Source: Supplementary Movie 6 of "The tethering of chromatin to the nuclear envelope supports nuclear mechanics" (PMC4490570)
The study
The authors film nuclei in living Schizosaccharomyces pombe, which has no lamins, and test how inner nuclear membrane proteins that link chromatin to the nuclear envelope affect nuclear shape under cytoskeletal forces.

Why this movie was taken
It is one of a set of matching movies, one per genotype. This nucleus lacks two inner nuclear membrane proteins, Heh1 and Ima1 (heh1Δima1Δ); no drug is mentioned. The envelope is marked with Cut11-GFP, a nuclear pore protein (grey). Right: three z-slices about the nuclear centre, 0.4 µm apart, with a red outline that appears to be the fitted contour; the printed slice numbers differ between first and last frames. Left: 3D rendering of the fitted contour, with a heat map of deformation from 0 (dark blue) to 200 nm (dark red). Caption: images every 2.5 s for 5 min, shown at 3 frames per second. No clock is printed, and the file's 86 frames do not match 5 min. Scale bar 1 µm (slices only).

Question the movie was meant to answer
Does the shape of this nucleus change over time, and if so where, by how much and for how long?

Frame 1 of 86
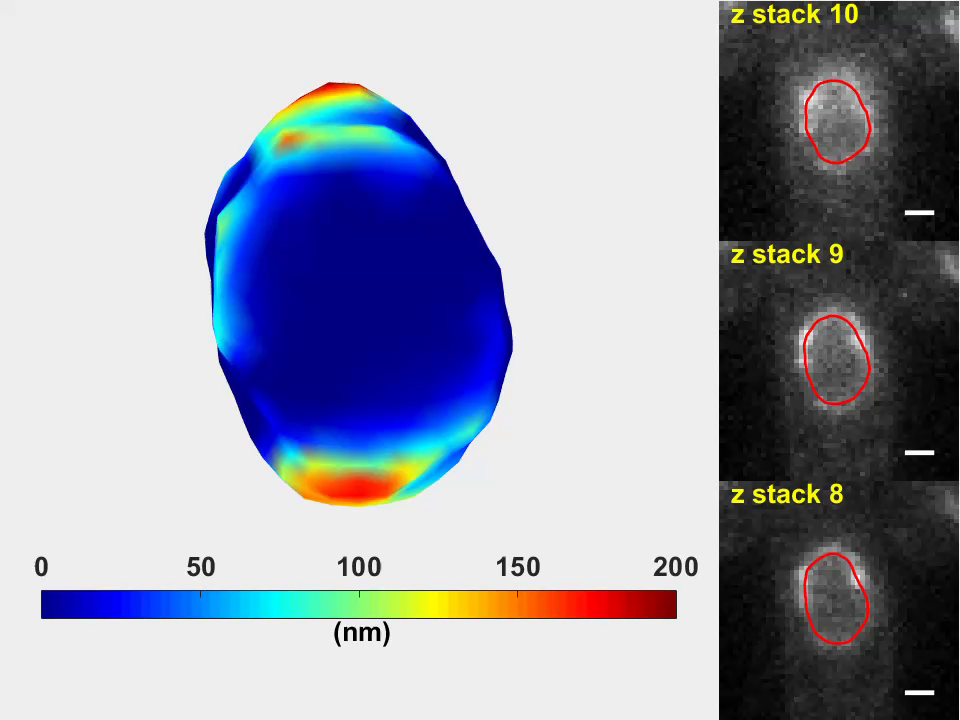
This fission yeast nucleus is bounded by a double membrane studded with pores, with no lamin meshwork beneath it. From other work, its stiffness is thought to depend partly on chromatin, which inner nuclear membrane proteins such as Heh1, Ima1 and Man1 tether to the envelope. In interphase, microtubule bundles couple to the nucleus, notably at the spindle pole body, and push against the cell tips, centring the nucleus while loading its surface. With Heh1 and Ima1 gone, chromatin should support the membrane less, so the movie tests whether such forces now deform it more, or for longer.

The nucleus begins as a closed, slightly lopsided ovoid, about 2.2 by 3 µm, and Cut11-GFP traces its rim unevenly, brightest along the flanks toward one end. The long axis probably follows the cell's length, judging from the faint cytoplasmic haze. Deformation is concentrated at the two opposite ends, reaching roughly 150–170 nm, with a weaker band of about 50–90 nm along one flank, while the broad face of the rendering stays near zero. Pushing or pulling along that axis could produce this pattern, but so could a stable elongated shape scored against a rounder reference. Microtubules are unlabelled, and one time point cannot show whether the ends are moving.

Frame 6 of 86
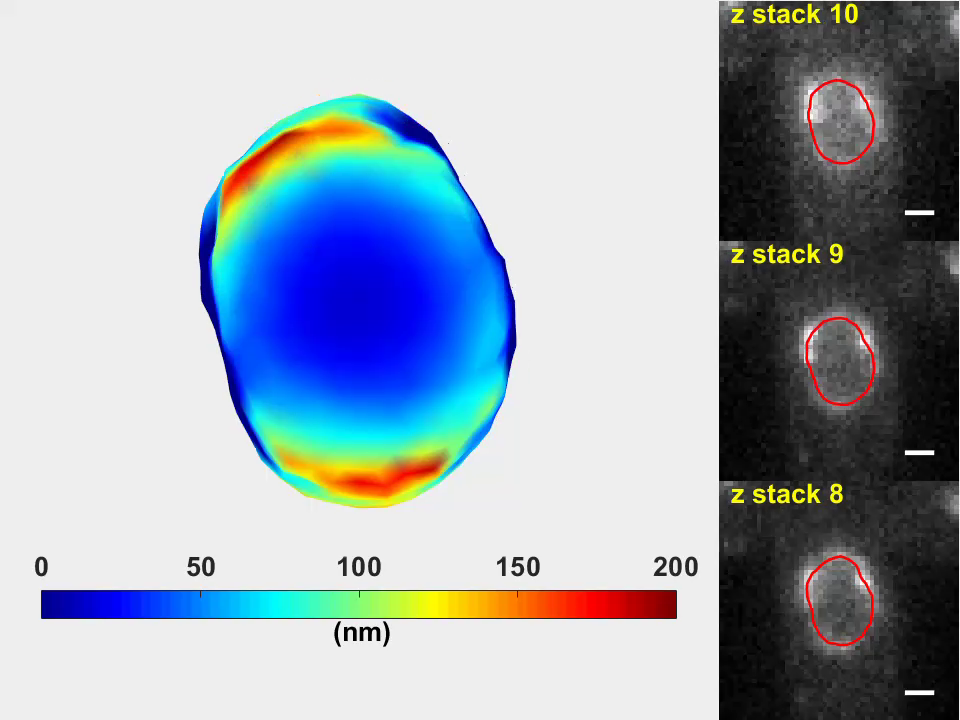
The nucleus keeps its overall ovoid form and stays stretched at both ends throughout these frames, while the largest values shift among the ends and their shoulders. The end nearer the brightest Cut11-GFP rim holds about 160–185 nm, then for a single frame eases to about 90–100 nm along the edge of its tip, with a near-zero band beside it, just as the opposite end climbs to about 190 nm. Both ends are then high again, at roughly 170–190 nm. The end-to-end deformation has therefore lasted six frames, although its details flicker. A fixed elongated shape scored against a rounder reference could supply that lasting part, but not the exchange between the ends.

Changing microtubule pushes on a poorly supported membrane could produce such brief swings, but thermal fluctuation or contour-fitting noise could too, because they are near the resolution of the images (about 0.16 µm) and the raw rim changes little. The slight rise across the broad face appears only at the end, so it is not yet a trend. Loss of Heh1 and Ima1 cannot be implicated without the matching genotypes.

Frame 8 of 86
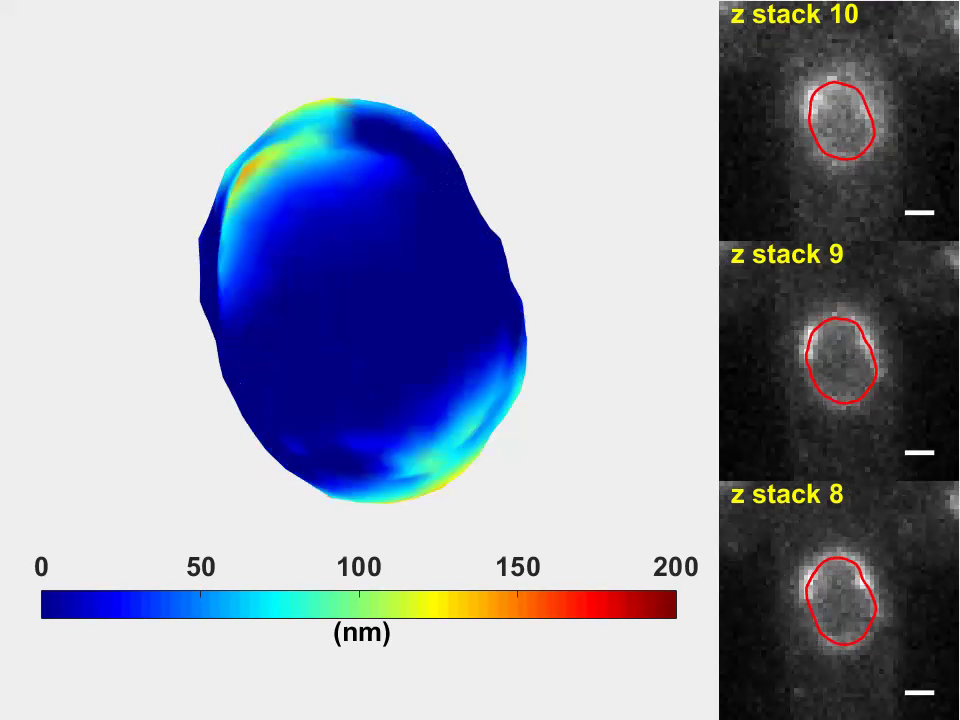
The nucleus loses most of its measured deformation while keeping its ovoid form, as expected if an envelope under load springs back when the load eases. Both ends first remain high, at roughly 170–180 nm, while the broad face falls back. By the current frame the far end has dropped to near zero over much of its surface, though its edge still carries about 80–120 nm. What remains elsewhere is about 140 nm on one shoulder beside the bright Cut11-GFP rim and 100–120 nm on the diagonally opposite shoulder. The earlier rise across the broad face was therefore transient.

The nucleus has also started to round: its central section is about 0.1 µm shorter and 0.15 µm wider than two frames ago. The map seems to score outward distance from the nucleus's usual outline, so an elongated nucleus would score at its ends, and a slight shortening would lower that score. Weakened or redirected microtubule pushing could explain both the rounding and the diagonal remainder. The change is still close to the resolution of the images, so refitting could contribute, and one fall is not yet evidence of lasting recovery.

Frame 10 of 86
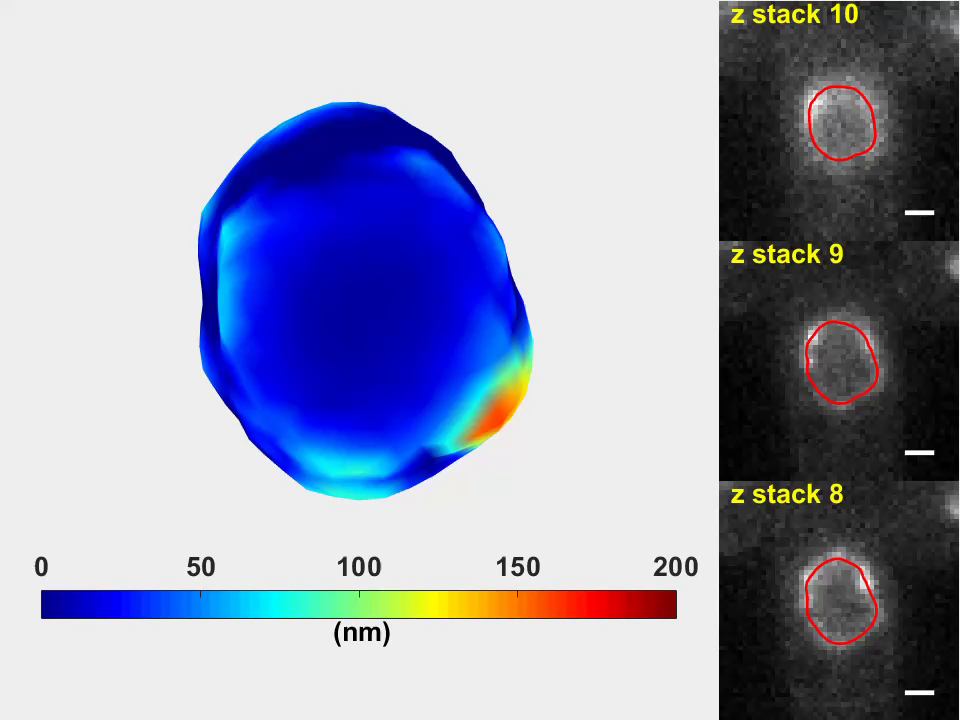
The nucleus swaps an end-to-end deformation for a mostly one-sided one, which argues against a simple recovery of the whole envelope. The shoulder beside the bright Cut11-GFP rim relaxes first, from about 140 nm to near zero over most of its surface, with a weaker patch of about 80 nm along the adjoining flank. The diagonally opposite shoulder stays near 100 nm, then sharpens into a compact patch of about 160 nm. There the contour in slice 10 becomes an outward corner, while its opposite end draws in slightly, making that section rounder.

A local push or pull, perhaps from a microtubule bundle, could raise one small region like this if poorly tethered membrane yields easily. This shoulder has been raised in every frame since frame 3, about eight frames, and reached about 190 nm in the middle of that run, so the new peak renews an existing bulge rather than starting one. The Cut11-GFP rim is dim there and the latest shift is only about 0.1–0.2 µm, so fitting noise remains plausible for the sharp corner. The slight rise across the broad face is within earlier flicker.

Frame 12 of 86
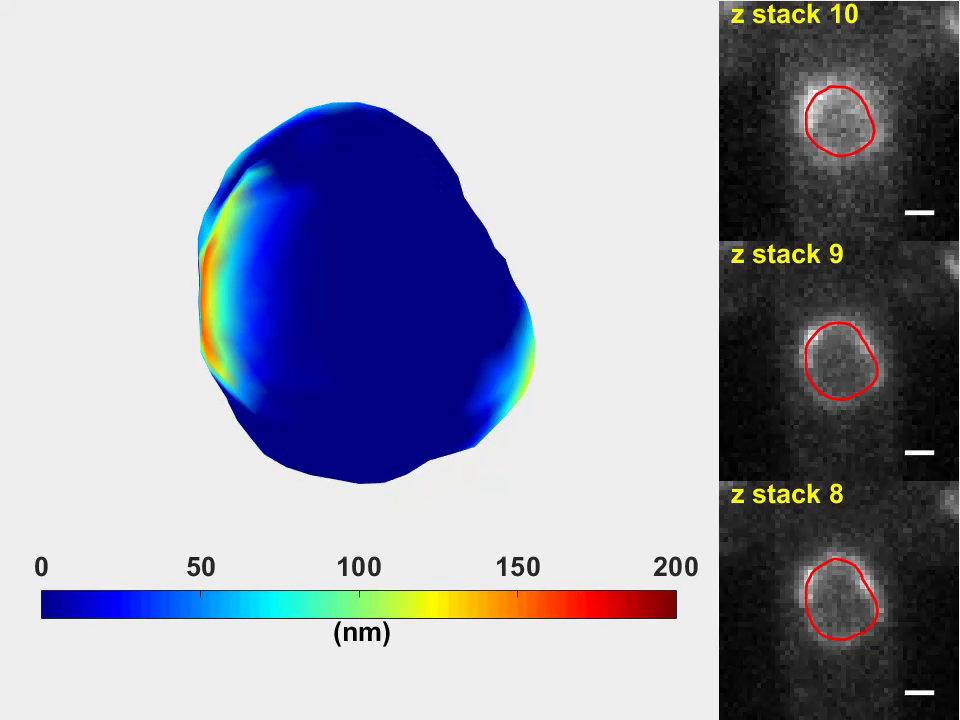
The nucleus shifts its deformation from its ends to its flanks, so the one-sided pattern I described last time was a momentary state. The shoulder beside the bright Cut11-GFP rim jumps from near zero to about 190 nm, then the peak is lower, about 150–160 nm, and lies farther along the same flank. The opposite shoulder falls from about 160 to roughly 100–120 nm but remains raised, as it has been in every frame since frame 3, making it the most persistent feature so far. Meanwhile the far end draws in by about 0.1 µm, so the nucleus becomes slightly shorter, and the flank between that shoulder and the nearer end flattens.

Inward pressure on one region can bulge membrane elsewhere in a closed nucleus, so changing microtubule pushes could probably produce this redistribution. The inward-drawn regions score near zero, suggesting the map may register mainly outward displacement. The fast jump on one flank, with little change in the raw rim, still allows fitting noise; the lasting shoulder is better evidence of real deformation.

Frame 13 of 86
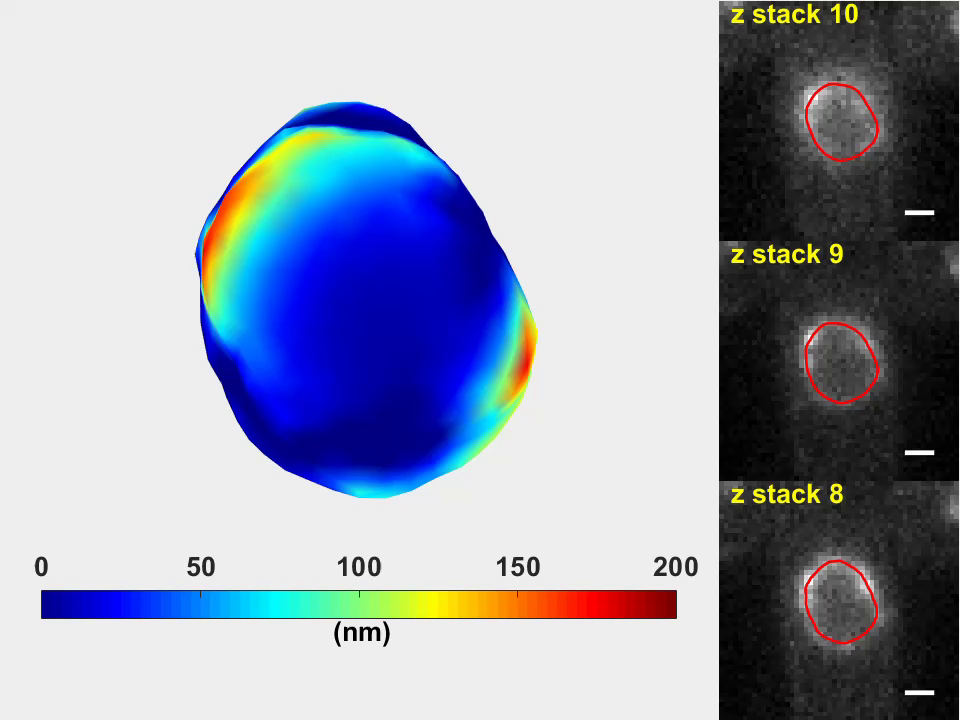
The nucleus partly lengthens again and carries its deformation along a diagonal. The far end moves back out, the flattened flank straightens and the contour in slice 10 grows about 0.2 µm longer, with 0.1 µm or less in the other slices, so the flank flattening was brief. The shortening was not fully undone: the central section is still nearly 0.3 µm shorter and 0.3 µm wider than at frame 1, so under the flicker the nucleus has become steadily rounder. The shoulder opposite the bright Cut11-GFP rim climbs from roughly 110 to 170–180 nm. Across the nucleus, the flank peak shifts back toward that rim at about 160–170 nm, and a weaker band spreads around the nearer end.

The same diagonal appeared at frame 8, so this pair of shoulders may mark a preferred axis of stretch, perhaps where microtubule bundles load the envelope. The far shoulder has now been raised for about eleven frames, which makes it the best candidate for lasting deformation, though its height fluctuates. A fixed asymmetry in shape would also bring the pattern back, and the latest change, about 0.2 µm at most, could still be refitting. Easing axial load could explain the slower rounding.

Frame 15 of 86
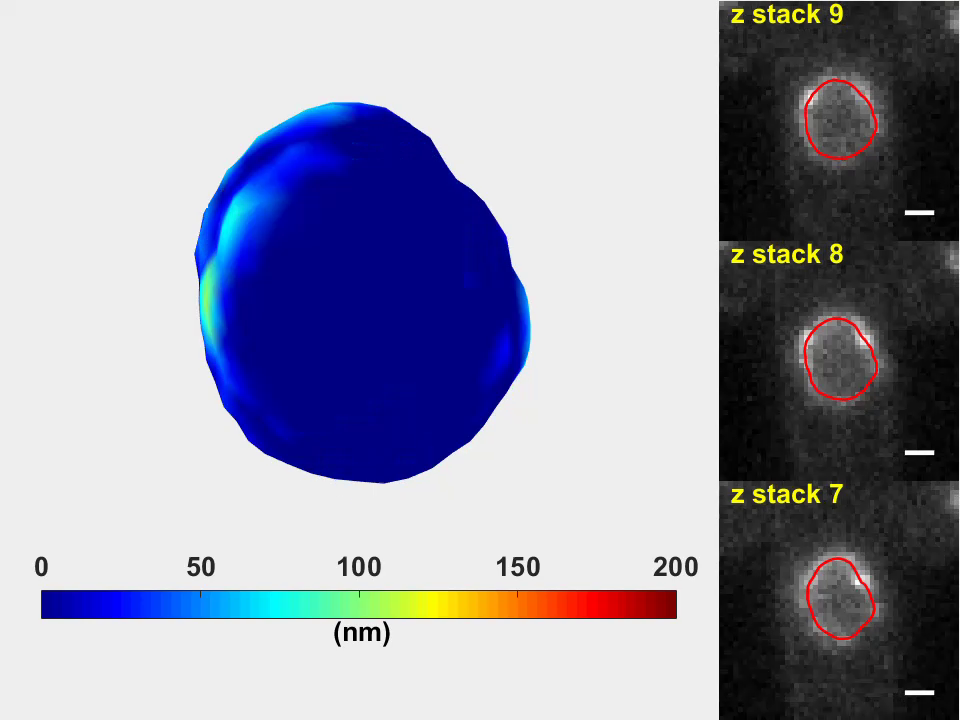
The nucleus relaxes over nearly its whole surface for the second time, and the far shoulder I called the best candidate for lasting deformation finally empties after about twelve raised frames (3–14). That shoulder yields first, falling from 170–180 to about 100 nm, while the flank beside the bright Cut11-GFP rim holds near 160 nm and the nearer end briefly rises to 100–140 nm. One frame later only a patch of about 100 nm remains on that flank, with about 50 nm at the far shoulder. Opposite the flank, a shallow dent beside a compact Cut11-GFP patch scores near zero, again suggesting the map registers mainly outward displacement.

Elastic recoil as microtubule pushing eases could explain this, and would mean the envelope can still recover without Heh1 and Ima1, though at this shoulder only after roughly 30 s if each frame is one 2.5 s time point. The displayed slices step down by one in the frame before the drop, while deformation is still high, so slice choice does not explain it. The outline shortens by only about 0.1 µm, so a refit could still account for part of the fall.

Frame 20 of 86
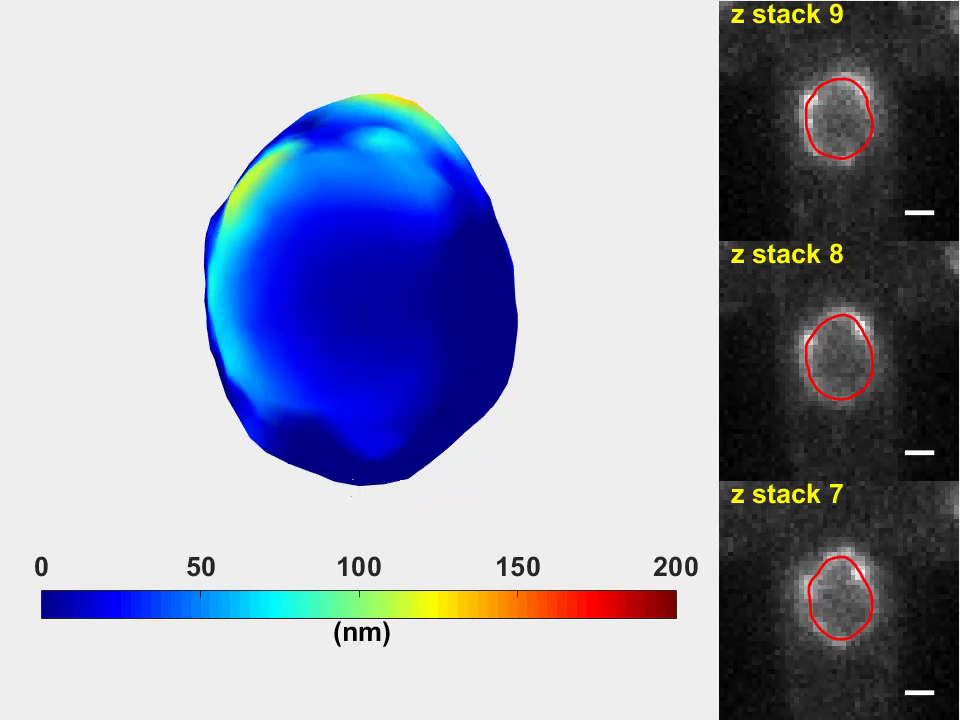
The nucleus draws in sideways and stretches along its long axis, so the relaxation at frame 15 gives way to a new end-to-end deformation instead of lasting recovery. The far shoulder retreats to near zero and stays low, weakening my idea of a preferred diagonal, while the dent opposite the bright flank smooths out. Deformation first moves along that flank, peaking near 140 nm beside the nearer end and then about 110 nm farther down. Both ends then rise, to roughly 150 nm at the nearer tip and 120–140 nm around the far end. One frame later the far end falls back, leaving the nearer end and its shoulder at about 120–130 nm and the broad face slightly raised.

Axial microtubule loading could probably lengthen a weakly supported envelope this way, with its contents limiting volume loss. The flank stays raised throughout, though its peak moves. The net contour change is still about a camera pixel, so fitting noise could supply much of the flicker.

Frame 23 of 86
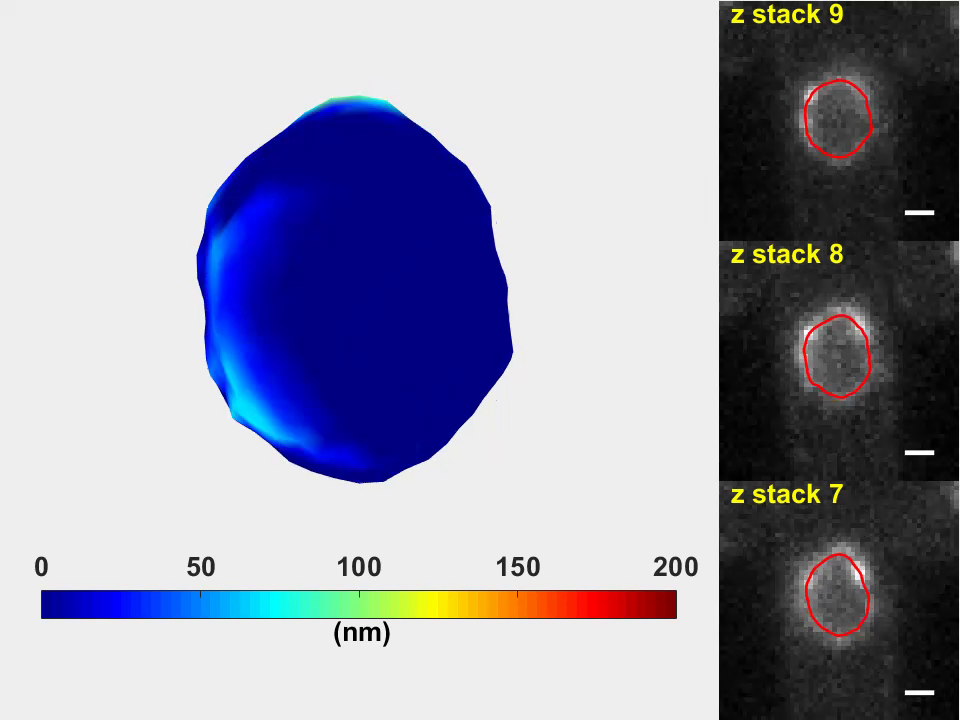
The nucleus relaxes over most of its surface for a third time, after a brief final rise at the end and flank that were already deformed. The nearer tip first climbs to about 160–170 nm and the flank beside it to about 140–150 nm. Both then fall in steps rather than at once, the tip to about 100 nm at its edge, while the broad face returns to near zero. The flank's peak weakens and shifts toward the far end, leaving about 70 nm there.

A fading axial push, with the envelope recoiling elastically, would fit this decline, and repeated recovery suggests that loss of Heh1 and Ima1 leaves some restoring stiffness. The recovery is incomplete, since the nearer tip has been raised for about six frames and has not emptied. The same slices are shown throughout, as they were across the drop at frame 15, so slice choice explains neither fall. Yet the contours shorten by only about 0.1 µm and drift sideways by less, so a small shift in the fit or reference remains plausible. The flank is still the longest-lasting raised region, but its moving peak argues against one fixed bulge.

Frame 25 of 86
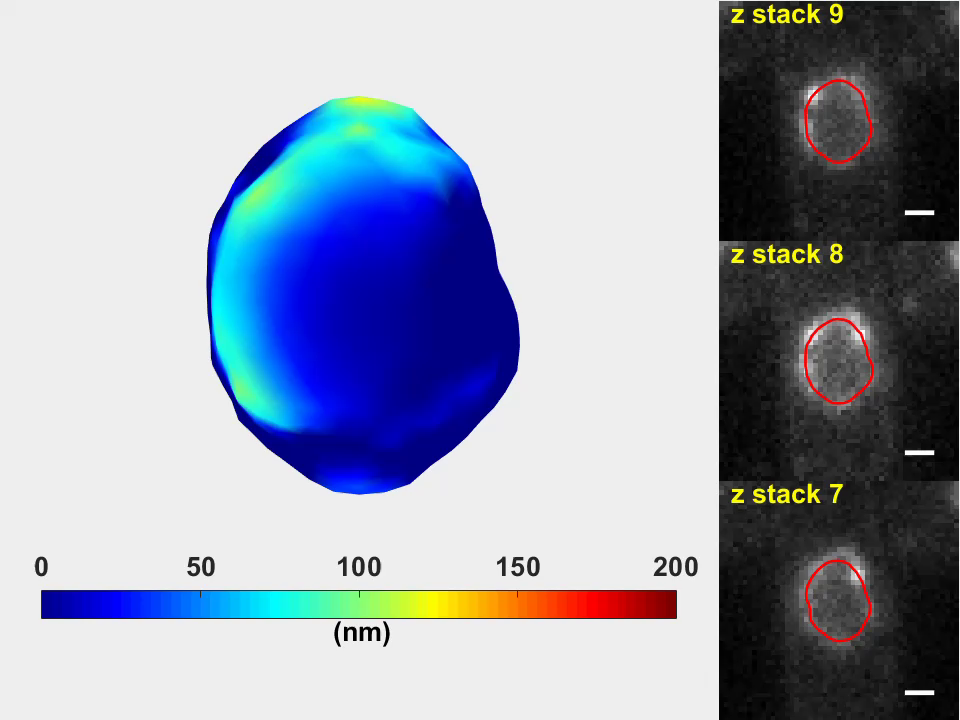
The nucleus deforms again within a frame of its third relaxation, so that recovery was short-lived, and the strain passes from the nearer tip to the flank. The tip jumps from about 100 to 170 nm, with both adjoining shoulders at roughly 100–120 nm, then falls to about 120 nm as the flank fills in as a continuous band of 70–110 nm. The opposite flank develops a shallow dent that lasts both frames and again scores near zero, while the far end stays low.

A brief axial push followed by sideways pressure on the dented side could produce this sequence, since nuclear contents displaced there would bulge poorly tethered membrane elsewhere. That remains a guess without labelled microtubules. The contours in slices 7 and 8 also shift toward the far end by about a camera pixel with little change in length, so nuclear movement or imperfect alignment could add to the score. The flank's repeated return still makes it the region most often deformed.

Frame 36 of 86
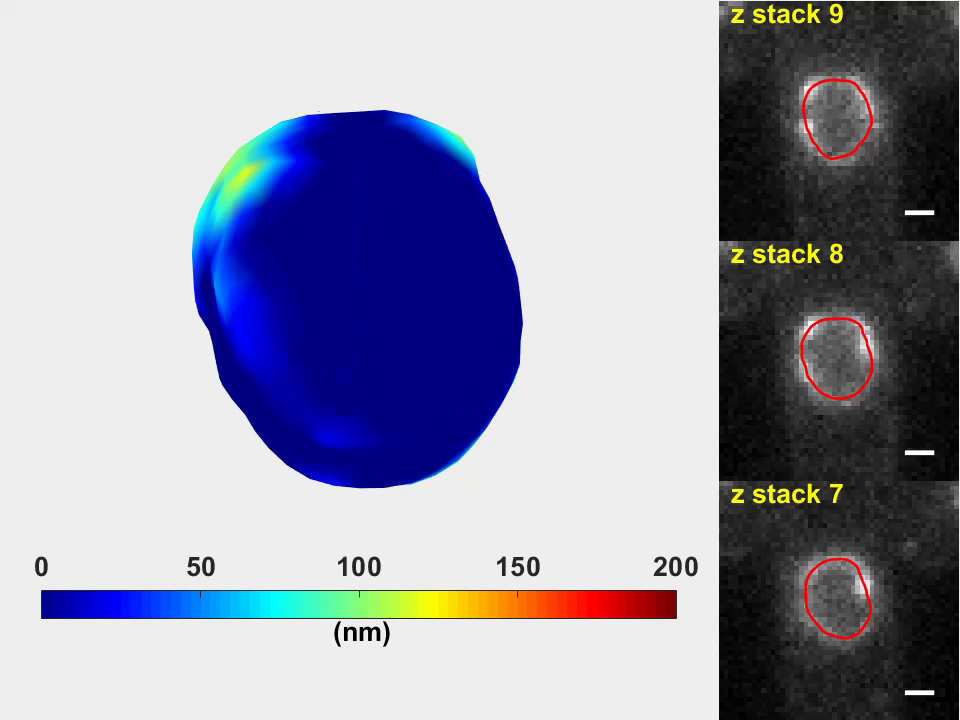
The nucleus stays deformed at its nearer end for most of this interval, with two surges, and only then flattens there. After easing to about 105 nm at the tip, the whole nearer end and the shoulder beside the bright Cut11-GFP flank rise to about 190–200 nm for two frames. They fall back, with roughly 75–110 nm at the tip and 120 nm along the flank, then the nearer end peaks again near 190 nm and the shoulder stays near 150 nm for several frames. The tip is now near zero, with about 120 nm left on that shoulder and 80 nm on the opposite one. The far shoulder rises only intermittently, to about 60–130 nm.

The surges are brief, but the tip had stayed above about 50 nm from frame 18 to frame 34, so this is the longest-lived deformation so far, about 40 s if each frame is one 2.5 s time point. The contour in slice 8 becomes about 0.15 µm shorter and 0.1 µm wider, and the opposite flank's dent has smoothed out. Probably a sustained axial microtubule push or pull on this end varied in strength, then eased or reversed and spread the displaced contents toward the shoulders. Such persistence favours a locally loaded or compliant envelope that recovers slowly, although a biased fit could also persist there. The shoulder now replaces the wider flank as the best candidate for persistent deformation.

